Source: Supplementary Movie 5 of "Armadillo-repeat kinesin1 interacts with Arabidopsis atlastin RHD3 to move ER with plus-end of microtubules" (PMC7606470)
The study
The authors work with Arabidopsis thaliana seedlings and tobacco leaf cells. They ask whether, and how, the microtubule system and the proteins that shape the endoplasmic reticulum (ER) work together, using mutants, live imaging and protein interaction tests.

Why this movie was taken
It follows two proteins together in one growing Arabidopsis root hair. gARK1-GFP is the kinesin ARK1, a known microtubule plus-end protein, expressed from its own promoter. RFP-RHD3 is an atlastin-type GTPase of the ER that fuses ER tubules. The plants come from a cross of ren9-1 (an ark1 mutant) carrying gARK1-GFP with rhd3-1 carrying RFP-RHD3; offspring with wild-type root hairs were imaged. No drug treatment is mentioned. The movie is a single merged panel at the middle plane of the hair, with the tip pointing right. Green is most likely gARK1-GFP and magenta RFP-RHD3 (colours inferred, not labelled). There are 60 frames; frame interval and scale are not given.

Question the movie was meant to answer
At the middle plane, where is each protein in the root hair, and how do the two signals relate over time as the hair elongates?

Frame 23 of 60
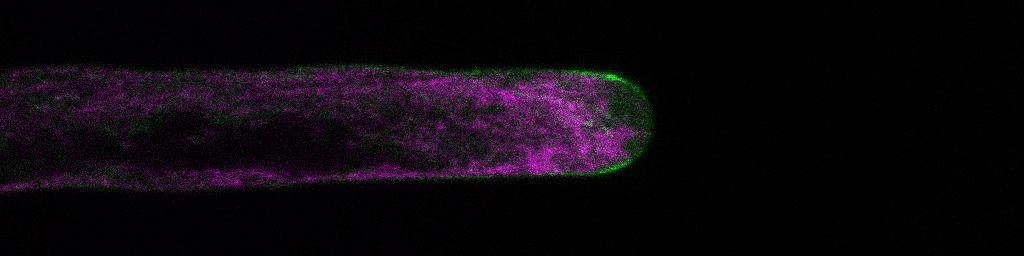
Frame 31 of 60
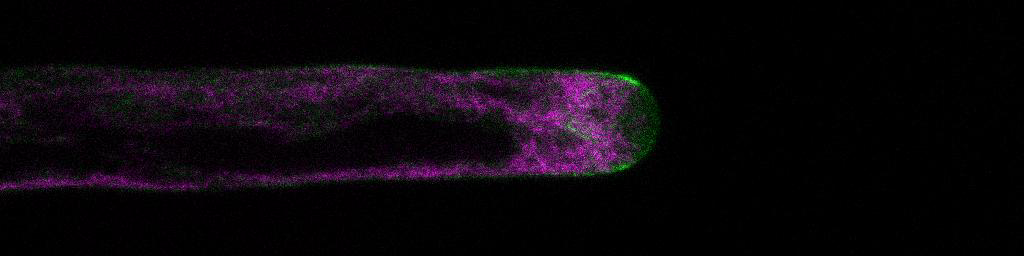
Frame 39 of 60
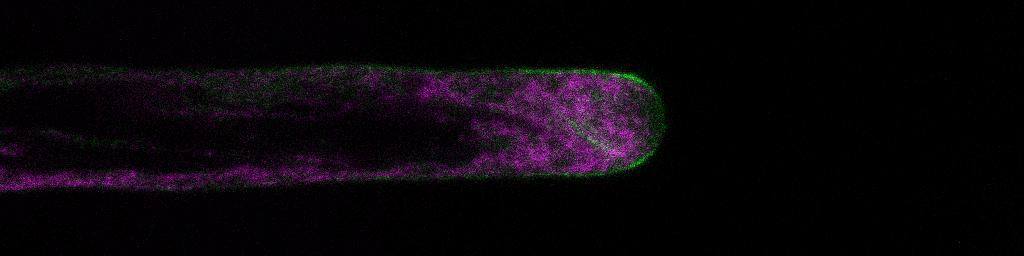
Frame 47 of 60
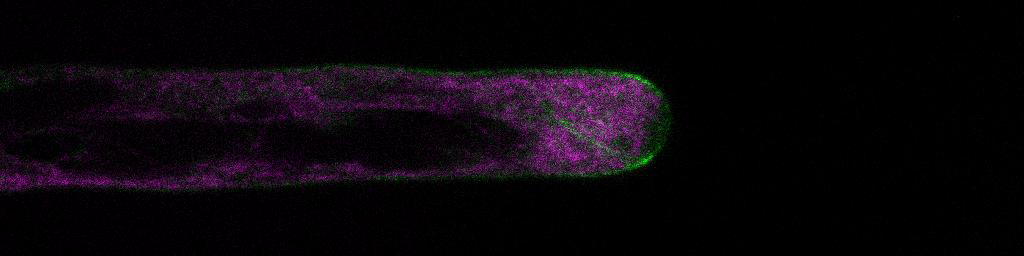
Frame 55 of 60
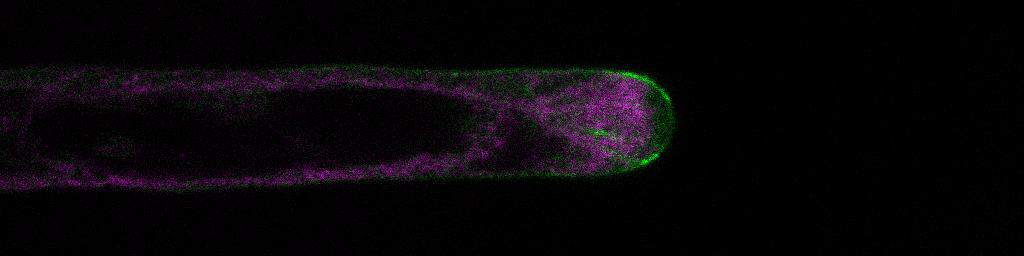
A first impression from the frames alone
Long-lived ARK1-decorated track where short-lived plus-end marks would be expected. Frames show: ARK1 marks an oblique line, clear in frames 27, 33, 39 and 47-49 and fainter but traceable between, with signal along much of its length. It persists through many rounds of ER and vacuole rearrangement. Known: ARK1 is reported as a plus-end kinesin that promotes microtubule catastrophe, so a persistent, extensively labelled path is not the simplest expectation. Inference: it may be a bundle whose members turn over along one path, a stabilised microtubule carrying lattice-bound ARK1, or many ends too close to resolve. The unknown frame interval limits the claim about lifetime.

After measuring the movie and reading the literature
Kinesin-marked track inside a growing root hair
In one growing root hair a slanting line of the microtubule kinesin ARK1 stays visible in the cell interior for 24 frames, most likely a bundle of microtubules, and the paper already points to such a "bundle" using an earlier frame of what appears to be this same movie; what keeps it marked was not settled.

The test that would explain this track came out against a firm answer. I first thought that green signal moved tipward along it in runs, as growing microtubule ends would. The same measurement at the mirror angle and in the ER channel gave similar slopes, and 4% of 297 control windows were as steep. Movement along the line is therefore not established. A microtubule marker in this plane and a frame rate that resolves comets are also needed, and neither exists here.

What is seen is solid but small: one track, in one hair, in one movie. The kinesin ARK1 usually marks the growing ends of cortical microtubules. Here an oblique green line lies deep in the subapical cytoplasm in frames 27-50. A line filter preferred its orientation to the mirror one in 24 of 24 frames, with medians 34.2 and 14.0, and was null in frames 1-8 and in the ER channel. RHD3 is not consistently enriched along it. The line swings between about 14 and 50 degrees and splits into strands around frames 50-54. The frame interval is not stated. From the scale of a matching figure panel and the paper's growth rate, 24 frames would be about 70-95 s, or 48 s at the 2 s given in Methods.

My best reading is a flexible bundle of microtubules carrying ARK1. Whether ARK1 marks successive growing ends or the sides of the microtubules cannot be told. The authors note that ARK1-GFP can label microtubules in leaf cells. One stabilised microtubule, or unrelated microtubules crossing the plane, remain possible; angle jumps of up to 24 degrees favour the latter. Five other movies do not show the track, but three are cortical views and two are thresholded 3D snapshots, so they are weak tests.

The source paper already contains the structure. It says endoplasmic bundles are occasionally seen without taxol, and the untreated panel of Supplementary Fig. 4c matches frame 13 of this movie, with an arrowhead on an earlier track. Endoplasmic microtubule bundles are shown in ren9-1 and rhd3-1 hairs and reported for ark1. What is left as new is only how long one such track lasts and that it swings and splits. This is a minor addition.

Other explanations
1. One long-lived or stabilised microtubule with lattice-bound ARK1, 0.2. For: continuous signal over several um; the paper says transiently expressed ARK1-GFP labels MTs as well as ends in tobacco leaf. Against: splits into strands in frames 50-54; this construct uses the native promoter. Lattice binding on a bundle is part of the best explanation.
2. Successive unrelated microtubules entering the plane near the same place, 0.18. For: angle steps up to 24 deg, brightness gaps, and other lines that come and go in frames 11-23 and 51-60. Against: orientation sign kept in 24 of 24 frames against 4 of 8 in the control frames.
3. Bleed-through, noise or display artefact, 0.02. Against: no magenta counterpart, mirror control and frames 1-8 null.

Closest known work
PMC7606470 (source, opened): nearest. Same construct and apparently same hair, occasional endoplasmic ARK1 bundles without taxol, more with taxol; ARK1-GFP labels MTs besides ends in leaf. Left as new: only the duration (24 frames) and the swinging and splitting.
PMC3871054 (opened at selected passages): ark1 root hairs have bundled endoplasmic microtubules extending to the apex; differs in being loss of function, and the passages read show no ARK1 localisation.
PMC6216294 (abstract only): kinesins at plus ends of microtubule bundles in fission yeast; distant.
The source's refs 28 and 39 on ARK1 catastrophe and ARM domain were not found by search and not read.

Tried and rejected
My own earlier claim of tipward runs matching the ARK1 comet speed is withdrawn: the windows were picked after seeing the kymograph and control channels gave similar slopes. A line detector with small cortex erosion found mainly the cortex. A run with a convolution-shape error is discarded. The pixel-shuffle null was too lenient, as all 60 frames passed, so the mirror-angle test replaced it. A fixed-path kymograph was blurred by swinging. Lengths from the tracked kymograph include gaps and cortex and were not used. One run gave no output.

